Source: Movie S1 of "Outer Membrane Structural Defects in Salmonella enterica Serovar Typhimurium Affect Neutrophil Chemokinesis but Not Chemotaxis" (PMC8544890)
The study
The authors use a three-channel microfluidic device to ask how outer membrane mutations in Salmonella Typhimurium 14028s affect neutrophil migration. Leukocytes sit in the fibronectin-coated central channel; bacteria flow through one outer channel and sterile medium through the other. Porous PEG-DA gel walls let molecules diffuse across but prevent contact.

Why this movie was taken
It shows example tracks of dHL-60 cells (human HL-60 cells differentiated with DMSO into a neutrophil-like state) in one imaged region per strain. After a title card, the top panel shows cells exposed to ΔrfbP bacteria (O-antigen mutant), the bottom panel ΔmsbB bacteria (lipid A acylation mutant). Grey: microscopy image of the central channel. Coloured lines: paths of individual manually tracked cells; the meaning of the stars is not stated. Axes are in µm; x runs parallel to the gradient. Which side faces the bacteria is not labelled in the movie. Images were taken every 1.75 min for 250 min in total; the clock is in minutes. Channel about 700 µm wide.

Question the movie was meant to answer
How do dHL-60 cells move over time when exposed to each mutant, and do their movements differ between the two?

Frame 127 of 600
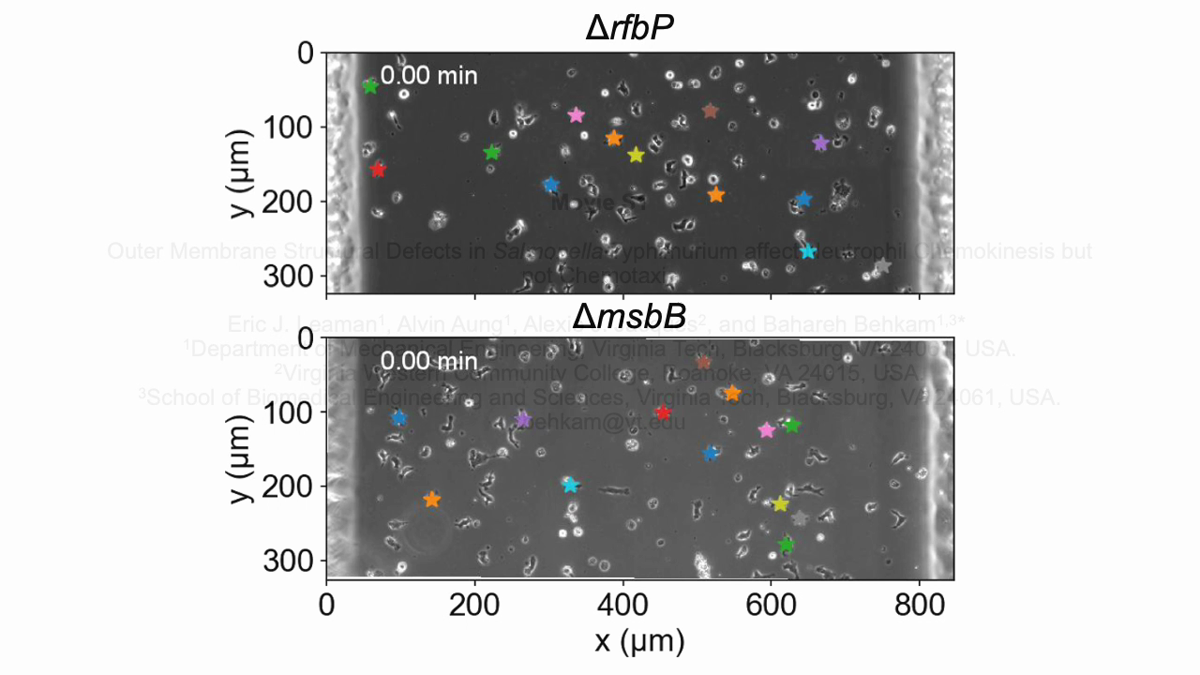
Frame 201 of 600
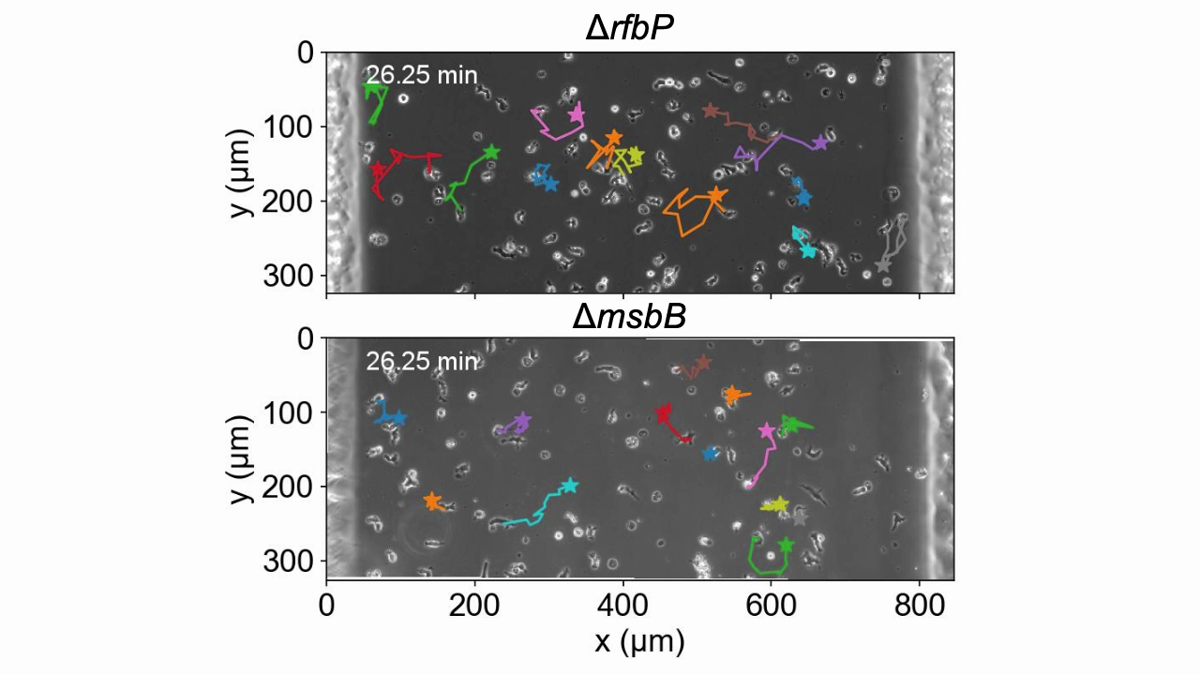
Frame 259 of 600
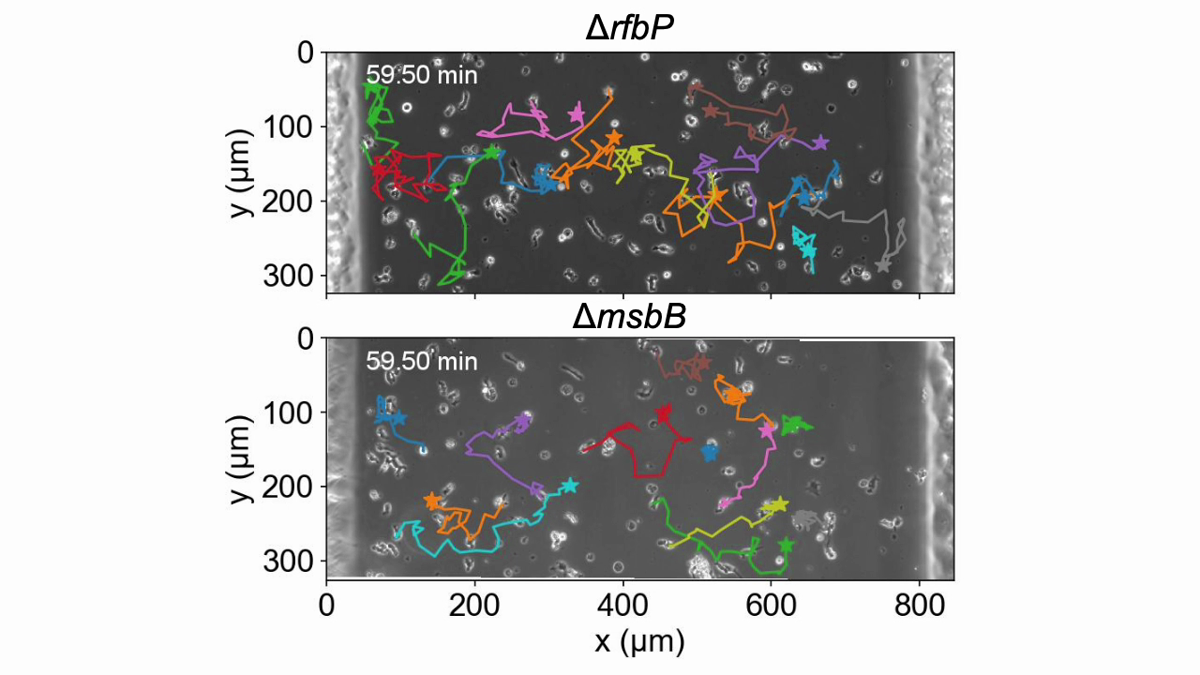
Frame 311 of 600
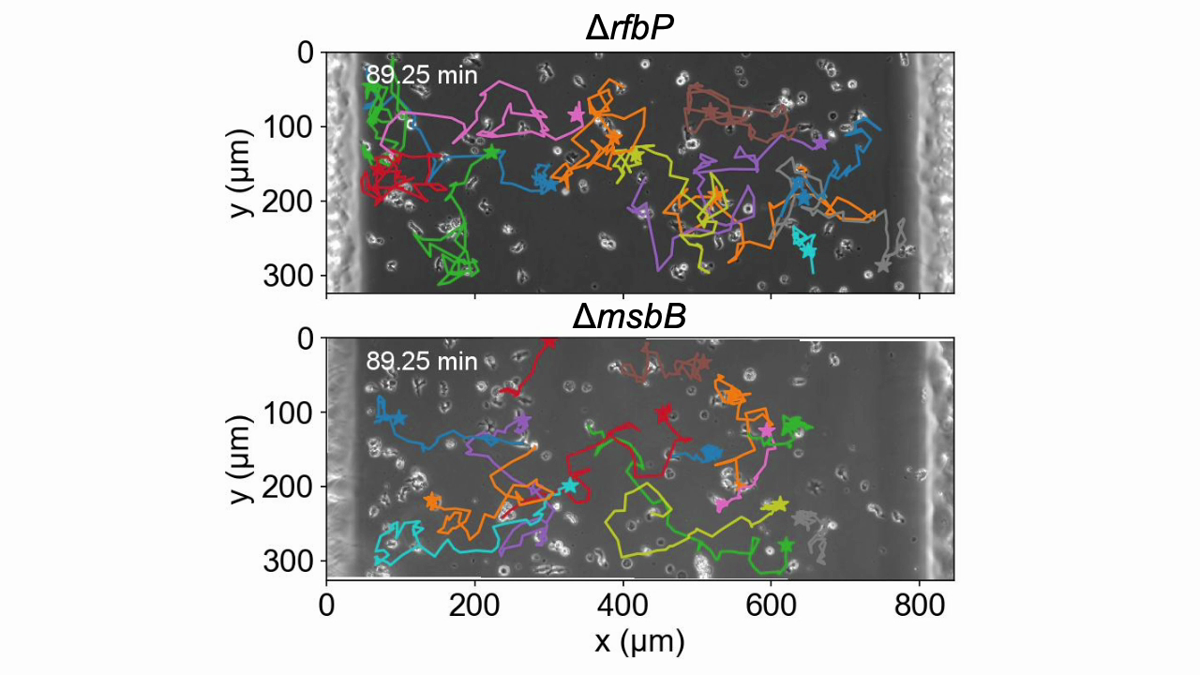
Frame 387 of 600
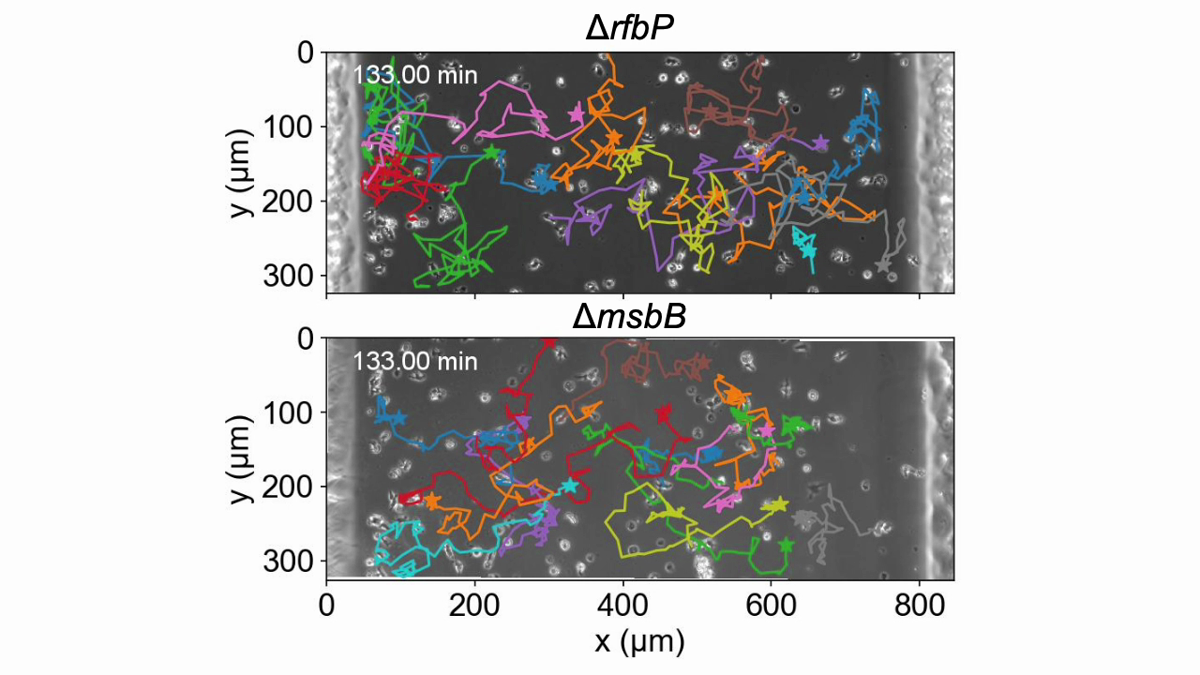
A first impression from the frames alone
The early difference between mutants looks like a delay in starting to move, not an inability to move. Seen: at 26 min the median farthest reach is about 35 µm facing ΔmsbB and about 60 µm facing ΔrfbP. Later, the near-still ΔmsbB cells all set off, each at its own time, and ΔmsbB cells go on to make runs of 100-150 µm. Known: losing one acyl chain from lipid A weakens TLR4 signalling, and LPS can prime neutrophil motility. Inference: under-acylated lipid A may lower the rate at which cells leave a non-persistent state while leaving their running ability intact. An average speed would mix these two effects. Different attachment at the start is an equally good explanation, because ΔrfbP cells have brighter phase rims at time zero.

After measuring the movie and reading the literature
Late start or slow movement: not separable here
Neutrophil-like cells facing the lipid A mutant took about twice as long to wander 50 µm as cells facing the O-antigen mutant, but general slowness, which the paper already reports, fits this as well as a 10-15 minute late start does, so the movie cannot tell them apart.

The first reader proposed that dHL-60 cells facing ΔmsbB Salmonella start late but then run normally. The tests that would settle this need replicate regions, wild type, no bacteria, TLR4 blockade and matched settling. None is possible here. The test I could run, slowdown against delay, does not separate the two.

The observation holds for 13 tracked cells per strain in one region each. At 26 min the median farthest reach was 29 µm facing ΔmsbB and 62 µm facing ΔrfbP (p=0.008). Median time to 50 µm was 40 against 21 min (log-rank p=0.019, Mann-Whitney p=0.07). At one hour 3 of 13 ΔmsbB cells and 1 of 13 ΔrfbP cells had not passed 50 µm; all three ΔmsbB cells left later. They shuffled around the start and were not frozen. Among all visible cells, more stayed put facing ΔmsbB for 35 min, and the panels met by about 50 min, though the excess is missing from the right third.

Slowing ΔrfbP cells to 0.65 reproduces the ΔmsbB departure times, but so does delaying them by 15 min, which fits 80 µm better. Timing alone therefore says nothing about mechanism.

Movement after departure is mixed. Tip speed was lower for 13 of 13 ΔmsbB cells than the ΔrfbP median (5.7 against 8.7 µm/min, p=0.003), and 3.5-min displacement for 12 of 13 (p=0.003). Synthetic tracks show that the tip measure is accurate. Yet over 7 and 10.5 min the gap was not significant (p=0.10, 0.16), and 17.5-min displacement was equal (p=0.91). Running is probably not fully intact, but a delay on top is not excluded.

The paper's pooled data favour general weakness: ΔmsbB has lower peak speed (13.4 against 16.9 µm/min) and peak diffusivity (27 against 49 µm2/min), and mean diffusivity shows no late catch-up. I therefore put weaker chemokinesis throughout at 0.45, delay at 0.25 and a regional or batch effect at 0.23. Any role of lipid A or TLR4 is untested.

The paper presents the movie as strong against weak stimulation, plots mean motility over time and calls other strains rapid or delayed. I found no per-cell departure times. The nearest other paper opened, PMC6422936, measures LPS effects on migrating fraction and velocity separately. What remains is a question: do departure times, corrected for speed, differ in the authors' tracks of at least 150 cells per strain?

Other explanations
1) Start-up delay, alone or added to a modest slowdown. For: a 10-15 min shift fits departure at every threshold, including 80 µm; all-cell retention converges by about 50 min; tracked ΔmsbB speed peaks at about 88-105 min against 52-70; longer-lag movement after departure does not differ significantly. Against a delay alone: lower short-lag movement after departure (13 of 13 and 12 of 13 cells below the ΔrfbP median), lower pooled peaks, no pooled catch-up. About 0.25.
2) Single-region, device or differentiation-day difference plus hand choice of cells as the main cause of the timing gap. For: one region per strain; cells from day 5-7; picked by hand for spread morphology; retention excess varies across the channel. Against: direction matches pooled data. About 0.23.
3) Different attachment at t=0. For: brighter ΔrfbP rims. Against: display backgrounds differ, and the slightly smaller ΔrfbP cells moved sooner. About 0.07.
Serum killed >99.9% of ΔmsbB and all but up to about 1% of ΔrfbP bacteria, so released products may differ in more than lipid A; this concerns cause, not timing.

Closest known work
PMC8544890 (source, opened): same cells and strains; weaker ΔmsbB chemokinesis in averages and peaks. Left over: per-cell departure time, for which the movie offers 13 cells per strain and cannot separate delay from slowness. PMC6422936 (opened by keyword passages), nearest outside paper: LPS pretreatment raised spontaneously migrating dHL-60 from about 10% to about 30%, and velocity was measured separately; it differs in purified LPS, priming before the assay and confining channels, with no lipid A mutants, and no departure times in the passages read. PMC12654218 (search result only): ΔmsbB attenuation in mice persists without TLR4 or caspase-11. PMC4820502 (search result only): msbB lipid A mutants give less monocyte cytokine release.

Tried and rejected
Rejected after the added test: my earlier claim that one uniform slowdown explains the late start; a fixed delay fits equally well. A first overlay tracker gave no output and its second version crashed and stalled on retraced lines. A connected-colour reach measure broke on faint or crossed lines (ΔrfbP brown, ΔmsbB cyan) and was redone. Mask overlap between images also showed ΔmsbB moving less but depends on cell area, so centroid retention was used. Automatic linking of all cells was not attempted: moving cells travel about a body length or more per image. Image changes are evenly spaced, about every three movie frames, with no sign of splicing. Could not be run: wild type, no-bacteria control, replicate regions, TLR4 blockade, matched settling time.

